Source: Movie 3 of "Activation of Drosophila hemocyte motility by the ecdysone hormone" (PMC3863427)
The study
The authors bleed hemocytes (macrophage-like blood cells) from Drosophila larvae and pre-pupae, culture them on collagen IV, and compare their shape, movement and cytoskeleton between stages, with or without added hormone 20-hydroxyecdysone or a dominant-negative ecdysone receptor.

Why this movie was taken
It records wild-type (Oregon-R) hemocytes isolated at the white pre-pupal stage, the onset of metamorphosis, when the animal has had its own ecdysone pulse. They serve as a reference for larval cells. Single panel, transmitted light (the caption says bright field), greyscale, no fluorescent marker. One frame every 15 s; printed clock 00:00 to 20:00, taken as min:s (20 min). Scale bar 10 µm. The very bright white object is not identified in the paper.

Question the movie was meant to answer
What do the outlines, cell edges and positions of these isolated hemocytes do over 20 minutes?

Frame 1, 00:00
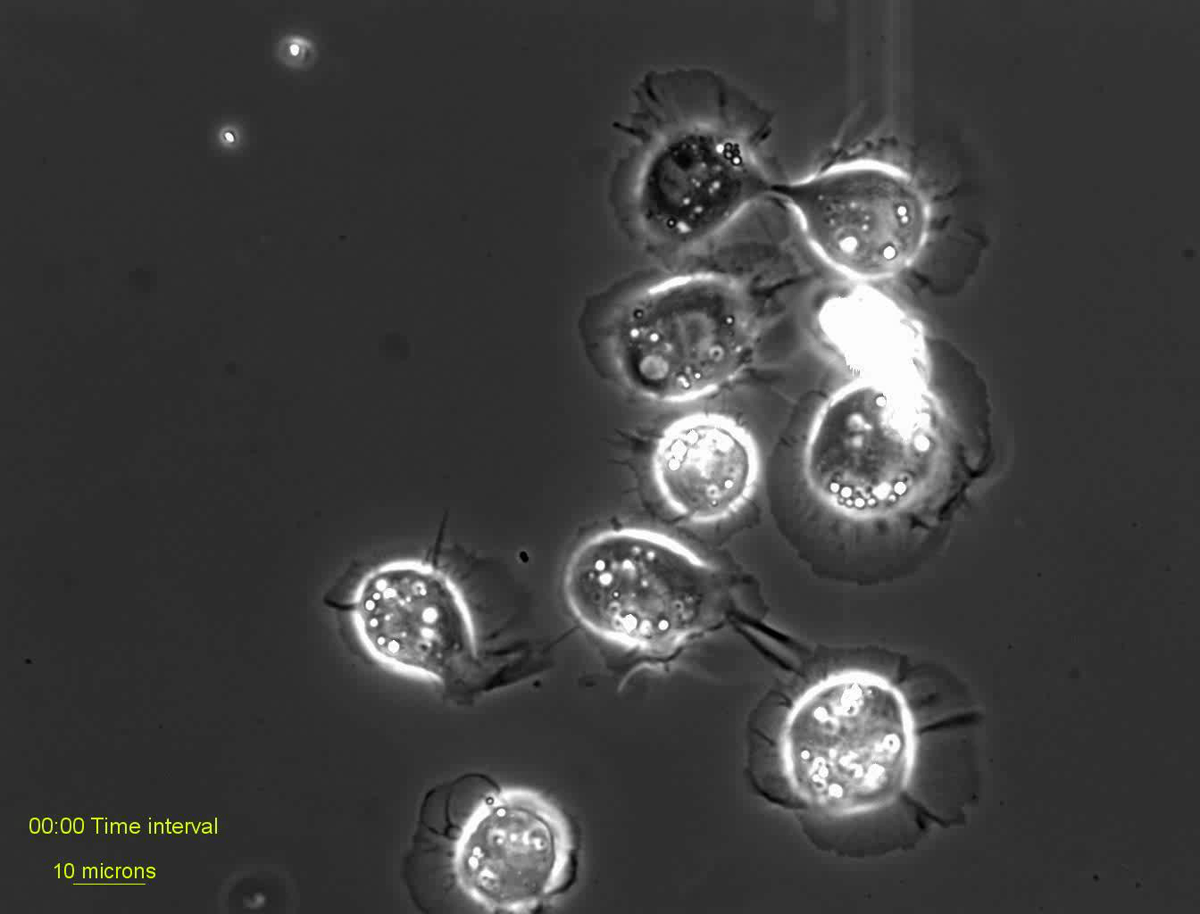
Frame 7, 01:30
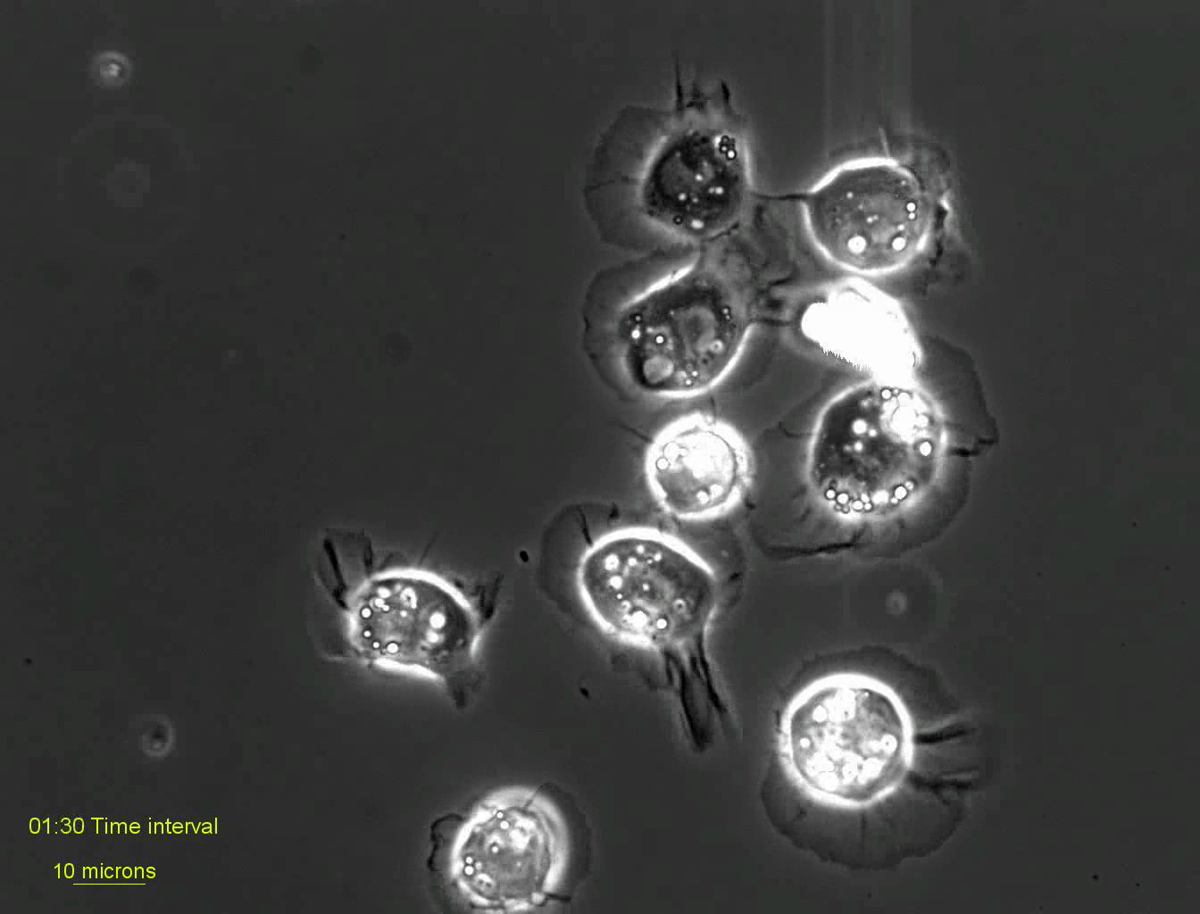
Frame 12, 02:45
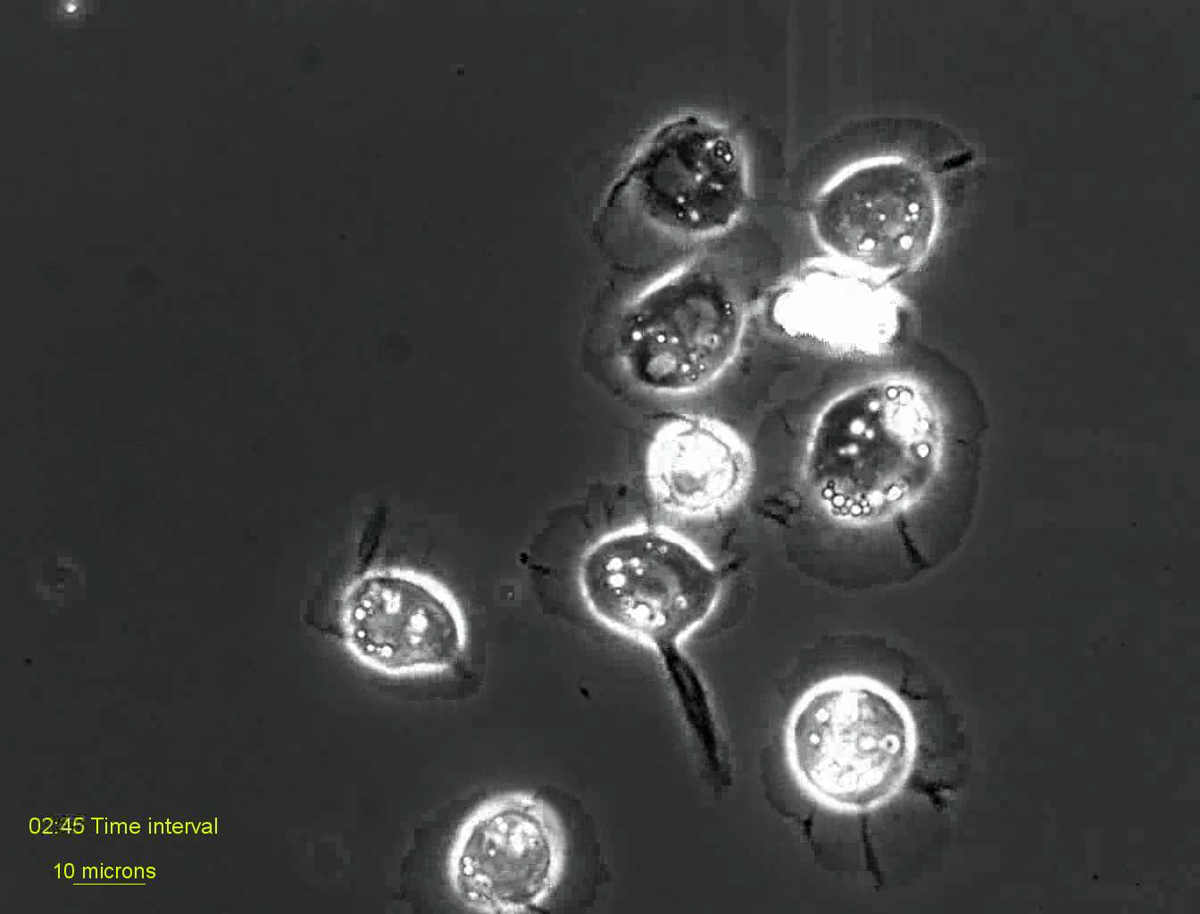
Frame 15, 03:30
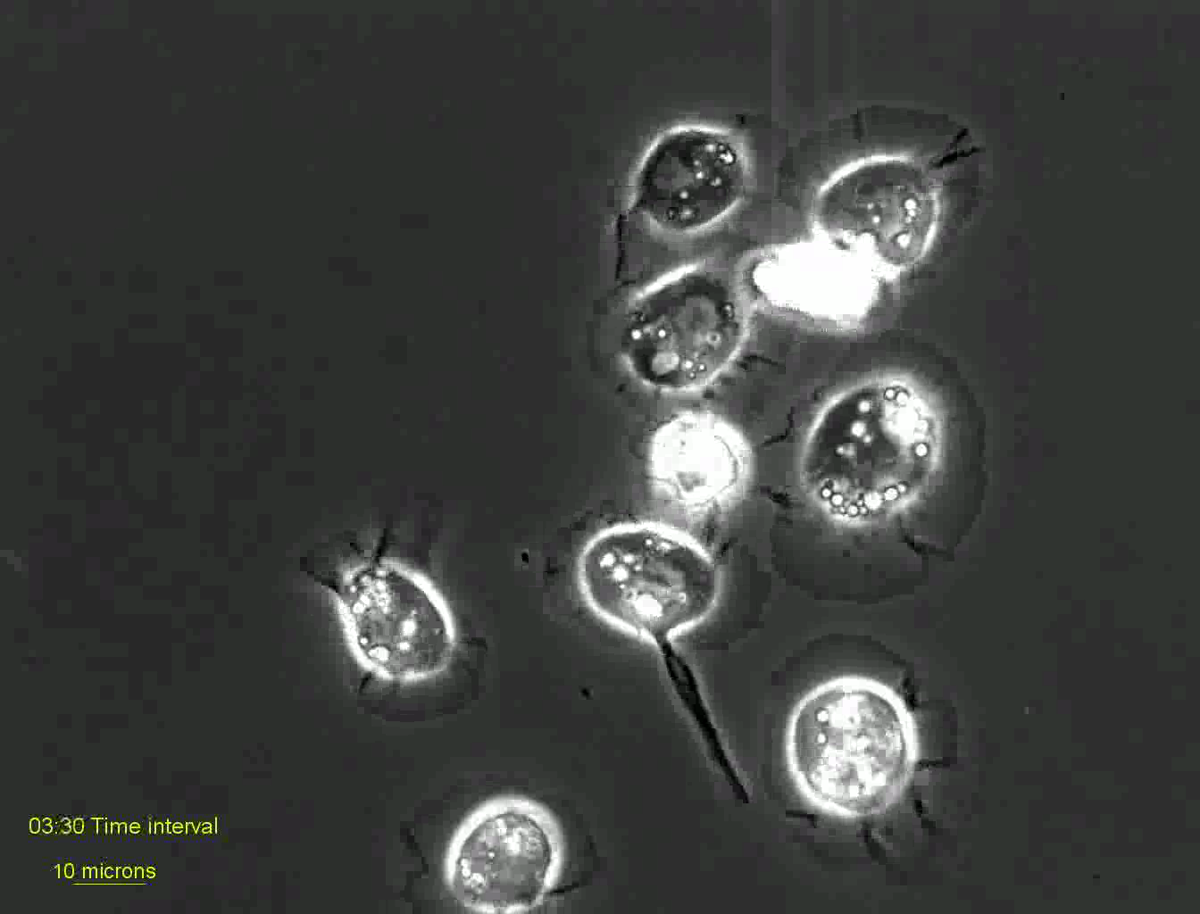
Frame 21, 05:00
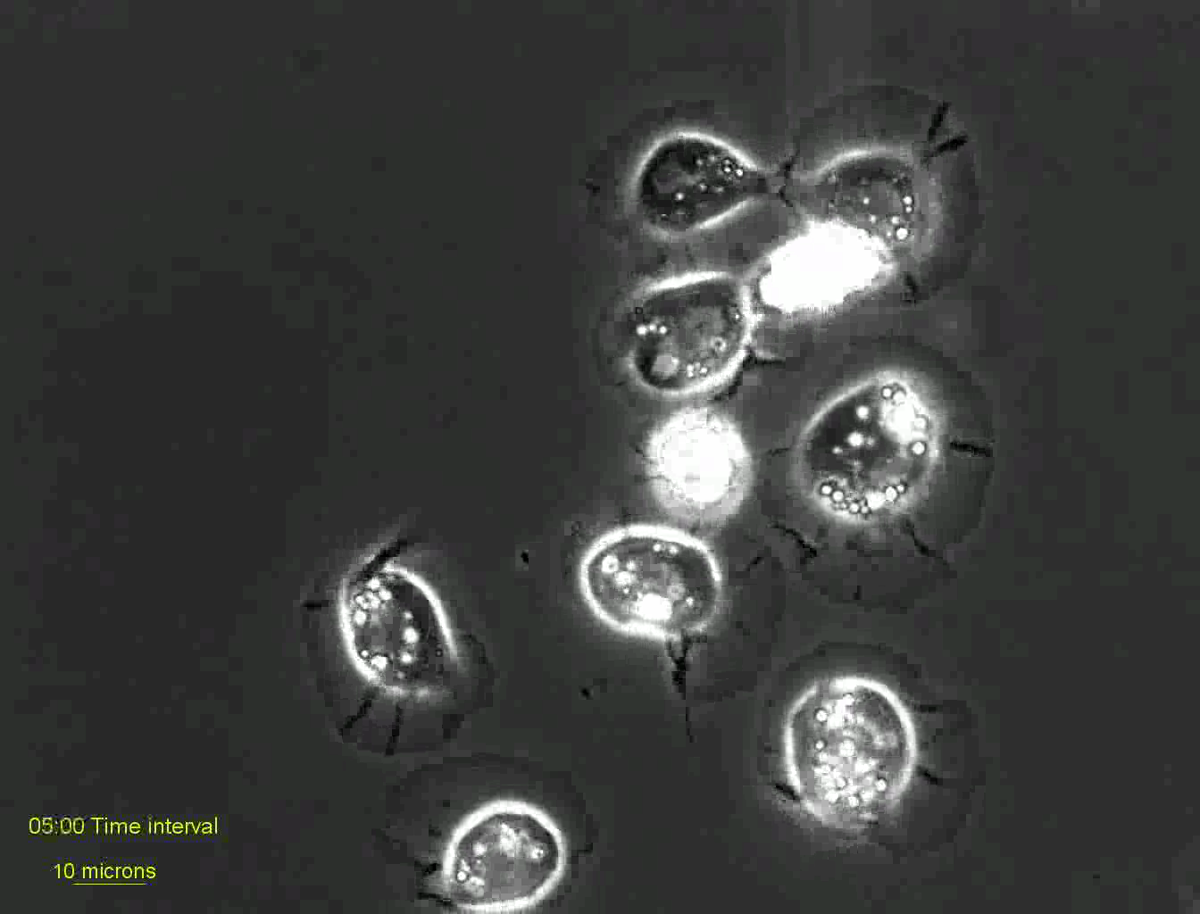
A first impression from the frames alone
Slow outward creep of the group: most net displacements point away from the cluster centre. Seen: after subtracting the small shift of a substrate speck, my rough contact-sheet positions put the upper-left body further left, the upper-right body further right, the largest cell to the right, the leftmost and lowest cells further left, and the lower-right cell down and right. The uppermost pair ends roughly 5-6 µm further apart than it began. The central oval cell is a clear exception, moving right. Late-drifting unattached bodies move up the field, so flow does not explain a downward shift. Established: contact repulsion disperses embryonic hemocytes. Inference: cells judged non-migratory one by one may be dispersing slowly as a group through biased edge collapse at contacts. The shifts are only a few micrometres and my reading error is a sizeable part of them.

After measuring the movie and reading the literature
Blood cells wander in place; dispersal unproven
Over 20 minutes these nine fly blood cells each wander 10 to 18 µm but end only 1 to 5 µm from where they began; six of nine end slightly further from the group's centre, which chance alone can give.

Two tests that would settle this could not be run: tracks of isolated pre-pupal cells, and tracks of several clusters over hours. What follows rests on one cluster of nine cells.

Pre-pupal hemocytes on collagen IV wave broad lamellae and spikes. The first reader suspected that the group slowly spreads, as embryonic hemocytes do by repelling each other. I tracked each body by its granule texture and also read outlines by hand, after removing 0.8 µm of drift. The individual shifts largely match the reader's description. The uppermost pair separates by 3.1-3.8 µm, not 5-6 µm, and the central oval moves 5 µm, mainly right, as an exception.

By tracking, six of nine cells end further from the centroid, by 0.8 µm on average; chance alone does as well 12.5% of the time. Neither half of the movie shows a bias. Some results lean the other way: outlines give seven of nine, 1.3 µm, p 0.058 or 0.044 by two nulls, and measuring from the upper six cells gives p 0.010-0.050. The answer therefore depends on method and centre, and error in three cells is 1.6-2.7 µm.

All nine cells travel 10-18 µm to end 1-5 µm away, so they wander around an anchor. Nearest-neighbour spacing stays at 25 µm. Repulsion should make cells step away from near neighbours. They lean that way by one null standard deviation at each of four lags, never significantly (p 0.15-0.19). Of five close pairs, three widen, one is unchanged and one closes by almost 4 µm. The radial test detects a 2 µm bias nine times in ten but a 0.8 µm bias only three in ten, so weak repulsion remains possible.

Two of two comparison clusters show no outward bias: probable larval cells, +0.05 µm in 10 min, and probable ecdysone-treated cells, -0.20 µm in 20 min. Larval cells barely move, so only the second compares active cells, and its tracking is less certain.

The source paper already describes random migration confined near the adhesion point; its common-origin tracks (Fig. 2A) cannot show dispersal. The nearest paper, PMC3252279, measured a confinement ratio near 0.1 in the same kind of culture. Embryonic repulsion is established (PMC4398973). Nothing new is established here.

Seen: small net shifts, low persistence, a weak outward lean. Untested: its cause. My reading, at about 75%, is chance in nine wandering cells. The uppermost pair's separation is one pair, of unknown cause.

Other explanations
1. Weak contact repulsion spreading the group, about 15%. For: the lean and the p values listed above; 3 of 5 close pairs widen by 2.2-3.1 µm; known in embryonic hemocytes. Against: 1 of 5 closes by 3.9 µm and 1 of 5 is unchanged; mean over five +0.76 µm overall and -0.17 in the second half; no bias in 2 of 2 other movies. No collision-by-collision test was made.

2. A local event in the uppermost pair only (1 pair), about 25% as the cause of that pair's separation: loss of the thin bridge seen at frame 1, or the very bright object that moves about 15 µm up and lodges beside the upper-right cell by frame 33. For: the upper-right cell shifts 1.5 µm right by frame 9. Against the bridge: cell connections are seen again around frames 21-27. Against the object: the cell's x goes from 122.1 to 121.5 µm while the object arrives. Cause untested.

3. Stage drift or zoom: not the main cause; drift removed, speck spacing changes about 0.2%. Flow was not measured.

4. Tracking error: real, 1.6-2.7 µm in three cells, 0.1-0.9 µm in six; it can change the outward count by one or two.

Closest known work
PMC3252279 (Sampson and Williams 2012; passages opened) is nearest: pre-pupal hemocytes ex vivo on gelatine move randomly, confinement ratio 0.10, directionality 0.11, around the original adhesion point. Same: stage and confined wandering (net/path 0.09-0.31 here). Differs: substrate; no group analysis in the passages read.
PMC4398973 (Davis et al. 2015; passages opened): embryonic hemocytes repel on contact, giving even spacing in vivo. Same: the proposed mechanism. Differs: stage and setting, and repulsion is measured there but not detected here.
PMC3863427: source paper, opened and mostly read.
PMC4761371: review of contact inhibition, search abstract only.
Left as new: nothing established; only an unproven lean of about 1 µm in one movie.

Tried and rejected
Watershed segmentation failed in the crowded upper group (first version, a check, returned nothing); replaced by texture tracking with forward-backward check and hand-read outlines, which were read once and not blind. Speck-based drift correction of the comparison movies failed (not used) and was replaced by removing mean displacement; the same treatment of the main movie gives +0.74 µm, p 0.13. The low p values from outlines with shuffling (0.044), the upper-six centre (0.010-0.050) and two of nine omissions (0.015, 0.020) are reported but not accepted as proof: they depend on the method, centre or cells chosen, and no correction for multiple tests was made.

